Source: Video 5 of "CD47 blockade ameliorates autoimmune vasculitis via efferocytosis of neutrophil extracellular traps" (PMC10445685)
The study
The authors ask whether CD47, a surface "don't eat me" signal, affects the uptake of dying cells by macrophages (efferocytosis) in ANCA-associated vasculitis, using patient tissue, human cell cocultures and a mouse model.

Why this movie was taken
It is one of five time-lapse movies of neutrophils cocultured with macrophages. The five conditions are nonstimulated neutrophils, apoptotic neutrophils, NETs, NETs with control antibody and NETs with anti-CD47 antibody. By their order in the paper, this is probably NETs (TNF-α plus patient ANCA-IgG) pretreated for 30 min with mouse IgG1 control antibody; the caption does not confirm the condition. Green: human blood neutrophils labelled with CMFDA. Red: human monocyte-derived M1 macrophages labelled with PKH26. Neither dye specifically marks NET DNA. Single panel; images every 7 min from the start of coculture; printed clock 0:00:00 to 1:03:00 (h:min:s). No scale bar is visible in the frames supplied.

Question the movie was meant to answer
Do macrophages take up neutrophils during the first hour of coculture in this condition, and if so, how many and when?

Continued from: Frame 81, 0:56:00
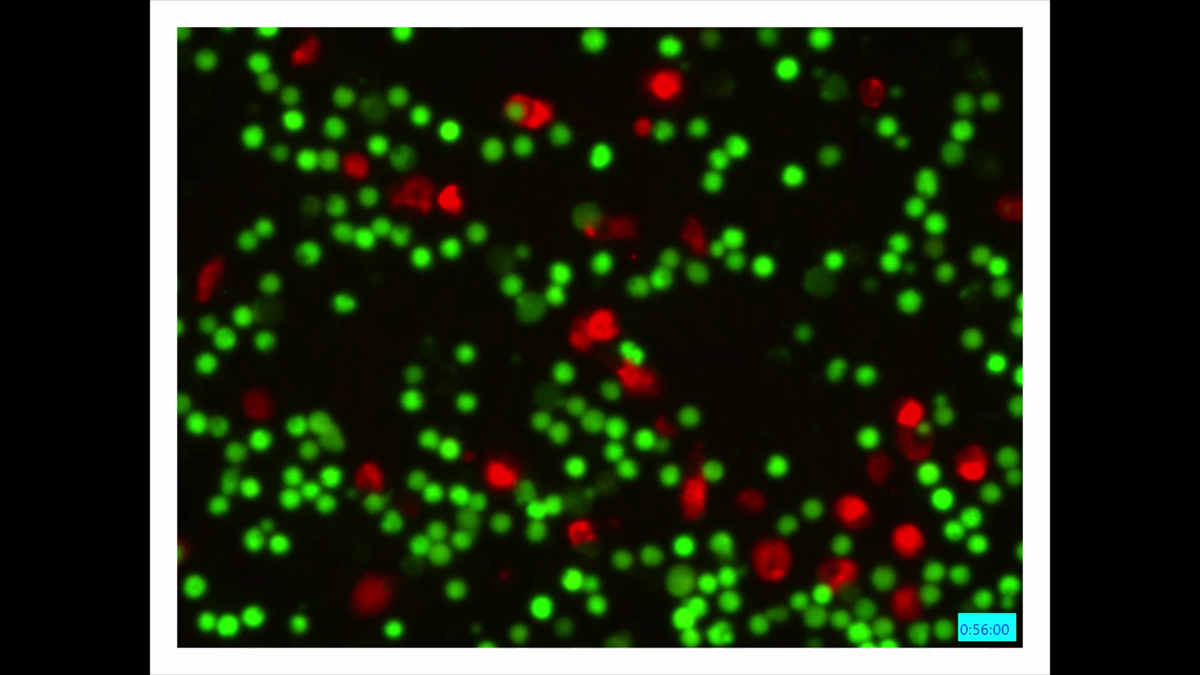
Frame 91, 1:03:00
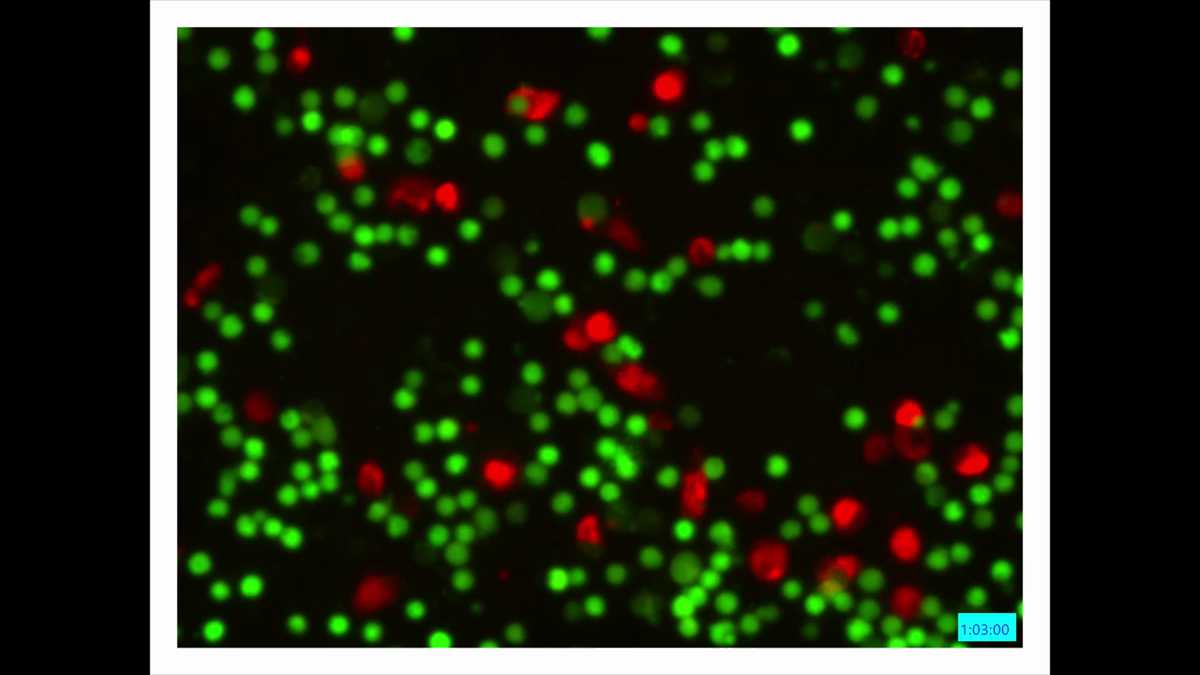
The best engulfment candidate has now persisted, which strengthens it. The broad macrophage above the central cluster still carries the neutrophil's CMFDA within its outline, in a hollow bordered by PKH26 around about three-quarters of it, and the target has dimmed further. Staying together as the macrophage changed shape favours a deep cup or internalization, although a firmly attached cell above or below could look similar.

Two other macrophages have gained CMFDA overlap. In the crowded lower region, a pale neutrophil that had lain at a macrophage's edge now coincides with a hollow in its PKH26, beside a brighter overlapping cell. The hollow was already there without CMFDA, so this is a possible capture seen once. The upper macrophage merely overlaps a hazy neutrophil, with no hollow. The central cluster still touches its two-lobed neutrophil, now joined by a dimmer one, without enclosing either. The crescent-shaped macrophage's CMFDA body has shifted to its junction with a neighbouring macrophage, so my captured-fragment reading is weaker.

In the close-up, one of two touching neutrophils has faded almost to a ghost, consistent with membrane failure and dye loss, but not specific for NET release.

The hour ends with no definite uptake and one probable whole-cell event, wrapped by 0:56. This condition alone cannot show whether CD47 limited uptake.

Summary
In efferocytosis, macrophages touch dying cells, read "eat me" and "don't eat me" signals, and either release the target or wrap membrane around it. Over this hour, contacts were frequent but usually failed to progress. Neutrophils kept settling for about 21 to 28 minutes, roughly doubling in view, and then levelled off, while most macrophages stayed put and changed shape.

One macrophage crawled to a rough-surfaced neutrophil above the central cluster, flanked it from 0:28 to 0:49 as it paled and swelled, then moved off. A lower-central candidate at 0:42 opened out by 0:49. The broad upper macrophage progressed furthest: it touched a neutrophil of ordinary brightness at 0:35, held it in a notch at 0:42 and 0:49, and bordered about three-quarters of it with PKH26 at 0:56 and 1:03. Pale, enlarged neutrophils became more common, consistent with membrane failure. All neutrophils also dimmed late in the hour, as in the study's other coculture movies, so bleaching probably contributes.

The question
The movie answers partly. I count no definite uptake and one probable whole-neutrophil uptake, by the broad upper macrophage: contact by 0:35, most wrapping between 0:49 and 0:56, persistence at 1:03. A pale neutrophil within a macrophage hollow in the crowded lower region at 1:03 is a possible second capture without follow-up; a simple overlap on an upper macrophage at the same time is weaker. With roughly 25 to 30 macrophages visible, whole-cell uptake looks uncommon. Videos 3 and 6 show larger, earlier and longer-lasting overlap, so such events would be recognizable here; single fields of unconfirmed condition cannot establish a difference in rate. Single-plane overlap cannot prove internalization or exclude missed events. NET DNA is unlabelled, so neither a CD47 effect nor NET uptake can be judged from this movie alone.

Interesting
1. The neutrophil most convincingly wrapped was not unusually dim when first touched, whereas a visibly failing one was held for at least 21 minutes and not engulfed. Dye loss may therefore be a poor guide to which cells macrophages eat. Confidence is low, with one case of each. Annexin V, a membrane-impermeant DNA dye and contact-time tracking in 3D would test this.

2. A PKH26 spot remains on the pale neutrophil after its macrophage moved away (0:56, still at 1:03). The same bright patch was part of the macrophage at the contact in earlier frames, so it was probably left behind as a torn retraction fibre, a tether or transferred membrane. The separation is fairly clear but the mechanism is not. Faster confocal imaging with a genetically encoded macrophage membrane marker would separate tethers from dye transfer.

3. One small macrophage travelled about 13 neutrophil widths, while most macrophages shifted by about one or less. Nearby neutrophils moved in similar directions in the same intervals, often by similar amounts, so it was probably a loosely attached cell carried largely by fluid. By contrast, the macrophage above the cluster advanced while its target barely moved, a better case for crawling. Shorter intervals, inert beads to report flow and an actin inhibitor would distinguish these.

